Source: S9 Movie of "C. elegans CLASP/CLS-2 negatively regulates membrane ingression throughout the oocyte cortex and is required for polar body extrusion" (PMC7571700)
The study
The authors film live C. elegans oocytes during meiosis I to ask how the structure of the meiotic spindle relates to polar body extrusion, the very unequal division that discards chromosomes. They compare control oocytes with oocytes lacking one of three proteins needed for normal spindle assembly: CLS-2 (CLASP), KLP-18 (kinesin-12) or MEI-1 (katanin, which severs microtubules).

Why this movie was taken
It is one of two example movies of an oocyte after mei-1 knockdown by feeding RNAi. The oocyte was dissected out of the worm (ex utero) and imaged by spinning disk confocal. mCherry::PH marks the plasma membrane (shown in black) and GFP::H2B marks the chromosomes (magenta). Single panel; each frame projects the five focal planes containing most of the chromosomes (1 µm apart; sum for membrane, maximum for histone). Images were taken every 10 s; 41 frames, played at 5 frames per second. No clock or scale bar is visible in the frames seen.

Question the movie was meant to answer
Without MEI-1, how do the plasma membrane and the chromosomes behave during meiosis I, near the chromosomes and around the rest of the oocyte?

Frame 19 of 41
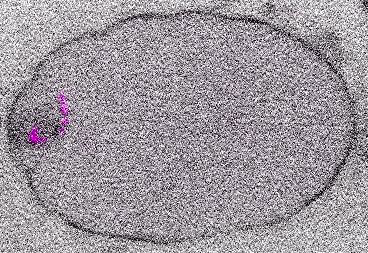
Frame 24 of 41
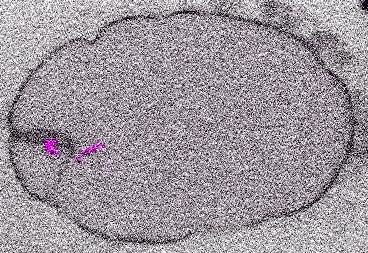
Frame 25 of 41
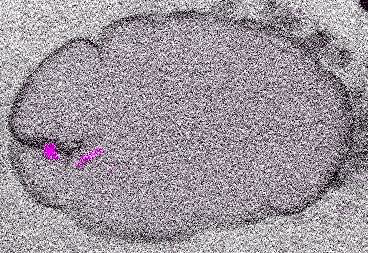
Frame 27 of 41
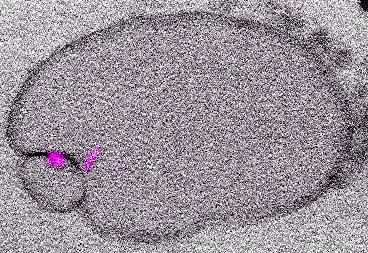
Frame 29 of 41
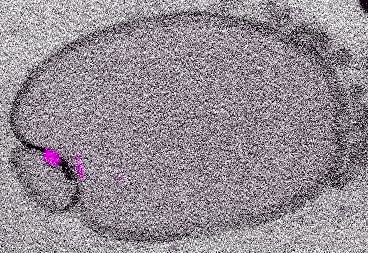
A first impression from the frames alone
The inner chromosome set stays close to the furrow tip on the way in and on the way back, as if tethered. Seen: once formed, the GFP::H2B file stays just beyond the tip of the mCherry::PH ingression as it deepens (frames 20-29). When the ingression shortens to a stub (frames 31-34), the chromatin returns toward the cortex and still lies at or across the tip. Inference: pushing by membrane explains the inward trip but not the return. The return needs a link (residual microtubules, midzone-like material, cortical actin) or cytoplasm refilling the space and carrying the chromosomes. Notes 5 and 6 favoured pushing or flow, and did not use the return leg as a test.

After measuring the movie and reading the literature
Chromosomes follow a failing membrane fold both ways
In one worm egg whose first division fails, the inner chromosomes stay near the tip of an infolding membrane as it goes in and comes back, but a normal egg and one other mutant egg show a similar trip, and the movie cannot tell a tether from being carried along.

When this mei-1(RNAi) oocyte tries to throw off a polar body, two furrows grow inward, meet, and give way. The first reader saw the inner chromosomes stay near the furrow tip on the way in and back, and suggested a tether. The tests that would decide (tubulin or midzone marker, full-depth stack, yolk tracking) cannot be run on this movie, and cytoplasmic patch tracking failed. The cause is therefore untested.

What is seen, in one oocyte: file and tip are 17.6 +/- 2.6 px apart in frames 20-26 and 12.8 +/- 1.6 px apart in frames 30-35, in an oocyte about 340 px long. Over frames 29-33 they move (-19,-17) and (-18,-11) px. 'Just beyond the tip' is only partly right. In frames 27-30 the furrows form a closed lobe with no free tip, and by 33-35 the chromatin lies beside the ridge. The outer set disappears and returns at 30-34, so depth is changing, and the file separates into bodies from frame 30.

The trip is not peculiar to this oocyte: 2 of 2 other testable oocytes, a control (S3) and a klp-18 oocyte (S7), show it. The second mei-1 movie, S10, could not test it. In S3 the membrane overshoots the inner set by about 20 px, which argues against a rigid link. A single GFP speck far from the membrane also returns, (-19,-23) px over frames 29-35 against (-24,-14) for the file, and it is above background in 18 of 20 frames. This favours contents being carried back together. Against that reading, the speck and file diverge on the way in, the speck drifts on after the chromatin has settled, and it is lost in frames 30-31. Its identity is unknown. I therefore put carriage by the collapsing lobe at about 50%, independent streaming or meiosis II transport at 25%, and a link at 20%.

The paper pictures what appears to be this oocyte (S6 Fig row 2) and says such furrows regress and release chromosomes in 3 of 11. Its control and klp-18 panels show similar excursions in stills. The membrane overlays and myosin figures do not address the tip. The nearest other opened paper, PMC11288632, reports stronger streaming and capture of sperm contents after mei-1 knockdown. What is left is a measurement of a pictured event.

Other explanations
1. Physical link (residual microtubules, midzone-like material, actin). For: small gap on return (2-6 px) and step correlation 0.6-0.8; overshoot in S3 and turning in S9 exclude only a rigid link. Against: the unlinked-looking speck also returns. Needs tubulin/AIR-2 imaging or microtubule depolymerisation; cannot be run. About 20%.
2. Independent transport at the start of meiosis II, or streaming. For: bodies separate at f30 as the return begins; mei-1(RNAi) oocytes stream more (PMC11288632); speck and file diverge. Against: file and tip return with similar displacement in f29-33. About 25%.
3. Projection or focus artefact creating the closeness. For: change of depth at f30-34. Against: close before and after it. About 5%.
Pushing can account for the inward leg; it cannot alone account for the return, as the first reader said.

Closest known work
PMC7571700 (source; opened) is nearest: it pictures this oocyte, reports regression with release of chromosomes, and suggests furrow pushing in cls-2. Left as new: only the measured distance and direction on both legs in one oocyte.
PMC11288632 (opened): mei-1(RNAi) increases streaming of sperm contents; in 12 of 51 sequences they came within 5.5 um of the spindle and stopped relative to it. Same: transport and capture in mei-1 oocytes. Differs: no furrow.
PMC10569601 (opened, searched passages): furrows collapse and regress in klp-7, zyg-9 and cls-2 oocytes. Differs: no chromosome-tip tracking found.
PMC13692239 (opened, searched passages): organelle packing proposed to push the meiosis I spindle outward. Differs: earlier stage.
PMC10775986 and PMC7760350: search results only, not opened.

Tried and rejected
Patch correlation of cytoplasm: interior fails (0.21-0.35), cortex strip gives 0.69-0.83 though shifts along the smooth cortex are arbitrary, so this test is uninformative. Global-maximum speck finder picked the file's halo in f19-24 and noise in f30, 31, 33; replaced by local search round hand-set positions and checked against background windows: 18 of 20 frames pass, f30-31 fail, and f33 passes only narrowly (11.4 against 10.0). Membrane gap after f35: no ridge detected, discarded; automatic left-cortex depths unreliable, not used. First S3/S7 gaps (0 px) were contaminated by dark chromatin; after masking, gaps of 3-5 px are partly set by the mask and are not evidence. S7 tip positions are sensitive to the mask; only its inner-set track is used.

